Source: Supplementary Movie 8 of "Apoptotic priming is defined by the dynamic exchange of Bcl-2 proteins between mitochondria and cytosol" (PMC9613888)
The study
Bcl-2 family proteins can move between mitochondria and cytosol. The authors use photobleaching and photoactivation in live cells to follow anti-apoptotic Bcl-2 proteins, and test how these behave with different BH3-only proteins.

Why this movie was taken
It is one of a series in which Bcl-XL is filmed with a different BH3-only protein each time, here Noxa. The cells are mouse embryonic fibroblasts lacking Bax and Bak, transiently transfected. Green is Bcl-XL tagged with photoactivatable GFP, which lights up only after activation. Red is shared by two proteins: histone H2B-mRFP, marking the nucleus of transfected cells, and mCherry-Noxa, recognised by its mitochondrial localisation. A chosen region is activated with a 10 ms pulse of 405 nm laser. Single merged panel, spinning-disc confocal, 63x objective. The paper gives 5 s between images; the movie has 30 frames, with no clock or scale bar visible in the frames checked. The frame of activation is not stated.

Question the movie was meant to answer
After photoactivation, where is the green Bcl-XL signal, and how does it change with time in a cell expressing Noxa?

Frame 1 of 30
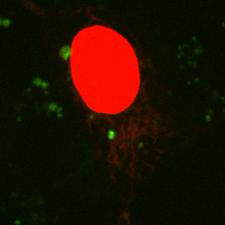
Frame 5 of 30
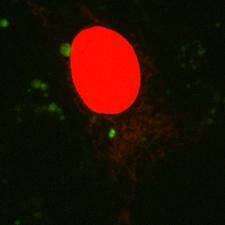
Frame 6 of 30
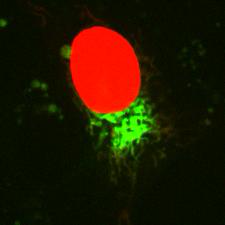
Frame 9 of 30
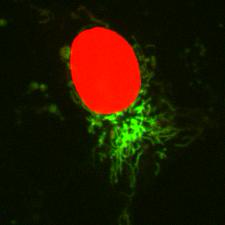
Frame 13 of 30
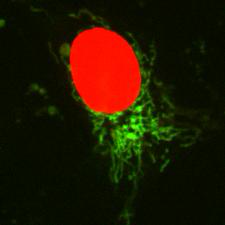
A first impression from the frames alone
Apparently isolated mitochondria gain Bcl-XL within about 10 s of the pulse. Seen: short mitochondria with no visible link to the mesh carry little Bcl-XL at frame 6 and are clearly lit by frames 7-10, with no visible cytosolic rise between them. Known: Bcl-XL can leave the outer membrane and rebind. Inference: the molecules arrive through the cytosol and are captured quickly, while Noxa is present. Hidden out-of-plane connections, brief fusion, focus change or some stray activation remain possible.

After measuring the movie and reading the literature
Separate-looking mitochondria near the pulse gain Bcl-XL
After Bcl-XL is lit up in one patch of a single cell making Noxa, four nearby mitochondria that look separate turn greener over about 20 seconds, which fits Bcl-XL's already known movement through the cell fluid, although hidden links between mitochondria were not ruled out.

Bcl-XL sits on the mitochondrial outer membrane but can leave it, cross the cytosol and rebind. The first reader saw short, apparently separate mitochondria light up after activation and inferred that route. The route itself cannot be tested here: there is no continuity marker, z-stack, fusion-deficient cell or non-shuttling control.

The brightening is real. In one cell with one pulse, 4 of 4 separate-looking objects chosen by a fixed rule gained green. Around the rods first described, green excess goes from about 800 before the pulse to 5,888, 7,787, 9,704, 9,701 and 11,147 at frames 6-10 while boxed red stays flat, and blurred red is present beforehand. Several things count against the wording. A third to a half of the signal is there at frame 6, so the pulse itself supplied part. Red contrast sharpens a little, and one dot becomes a rod by turning. Separation is not established: at low thresholds the rods mostly join the mesh.

The later climb needs transport. The patch dims as the ring around it gains, and half-filling comes later with distance, about 0 to 22 s. Bcl-XL alone does the same, with 6 of 6 separate-looking objects climbing. Bcl-2 fills its 20-30 px ring in about 27 s rather than 5 s, and near rings with tBid or Bim mostly step once. This fits shuttling. But tubule diffusion also gives a gradient, and fragmented-looking mitochondria with tBid and Bim would block it too. If rods filled through hidden long links they might lag behind connected tubules at equal distance; of three testable, one was faster, one similar, one slower at first, which decides nothing. A cytosolic rise of at most 1 grey level allows fast capture without proving it. I put cytosolic exchange at about 60% and hidden links at about 25%.

The paper pictures this spread in this very cell (Fig. 2A) and in Fig. S1B but plots only loss. Its own FRAP gives a Bcl-XL half-time of about 7 s (Fig. 1A). PMC3594749 had already shown Bcl-XL exchange in about 20 s without matrix-marker recovery, including similar kinetics in Bax/Bak-null MEFs, and arrival of photoactivated BaxS184V in a second region. What is left is a direct but expected view in one cell. Nothing is specific to Noxa.

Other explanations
1. Faint or out-of-plane tubule links, or brief outer-membrane fusion, with lateral diffusion: about 25%. For: rods join the mesh at low thresholds with saddle 22-26 over 13; separate objects do not consistently differ from connected ones. Against: similar spread in a cell whose mitochondria look granular; published lack of matrix-marker recovery, which does not exclude outer-membrane links. 2. Stray 405 nm light alone: about 5% as whole cause, likely part of the frame-6 step. For: 0.33-0.40 present at frame 6, and near rings step with tBid and Bim. Against: continued climb in 4 of 4 objects. 3. Focus or reorientation alone: about 5%. For: dot-to-rod change, red contrast rise, a far rod appearing in both colours at frame 11. Against: flat integrated red. 4. Already lit pieces moving outward: about 5%. For: mitochondria move between frames. Against: dim rods visible in place at frames 6-9.

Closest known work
PMC3594749 (opened) is nearest: GFP-Bcl-XL recovers about 50% on mitochondria with half-time about 20 s while DsRed-mito does not, so recovery is not due to mitochondrial dynamics; similar kinetics for mRFP-Bcl-XL in Bax/Bak-null MEFs; paGFP-BaxS184V activated in one region arrives on mitochondria in another (half-time about 200 s), and dissociated molecules rebind. Same: exchange on this time scale in this cell type, and a donor-to-recipient design. Differs: FRAP for Bcl-XL, no Noxa, no single separate organelle. Left as new: only the direct view of four separate-looking mitochondria in one Noxa cell, which is expected. PMC9613888 (source, opened): loss quantified, gain only pictured. PMC6414199 (opened): returned only FLIM methods. PMC5020405 (opened): no match to my words. PMC6614423 (abstract only): Noxa binds Bcl-XL.

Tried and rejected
Noxa-specific capture: rejected, Bcl-XL alone shows the same filling. Separate versus connected at equal distance: inconclusive, 1 faster, 1 similar, 1 slower of 3 in the Noxa cell. Isolation by threshold: failed, depends on level; even the count of separate objects at frames 8-14 runs from 0-5 (level 20) to 3-12 (level 40). Far left rod (about 79 px) as a cleaner recipient: appears in both colours at frame 11, so partly focus or movement; then green 18.6 to 36.4 and red 19.0 to 24.8 by frame 19, weak because colours are mixed by compression. Nuclear green steps 1.8 to 6.8 at frame 6 and creeps to 9.7: free pool or scattered light, not decisive. Discarded: Bad ring totals (ring exceeds patch), Bim patch means in a check (nan), far rings with plateau near zero in Movies 2, 4 and 5.

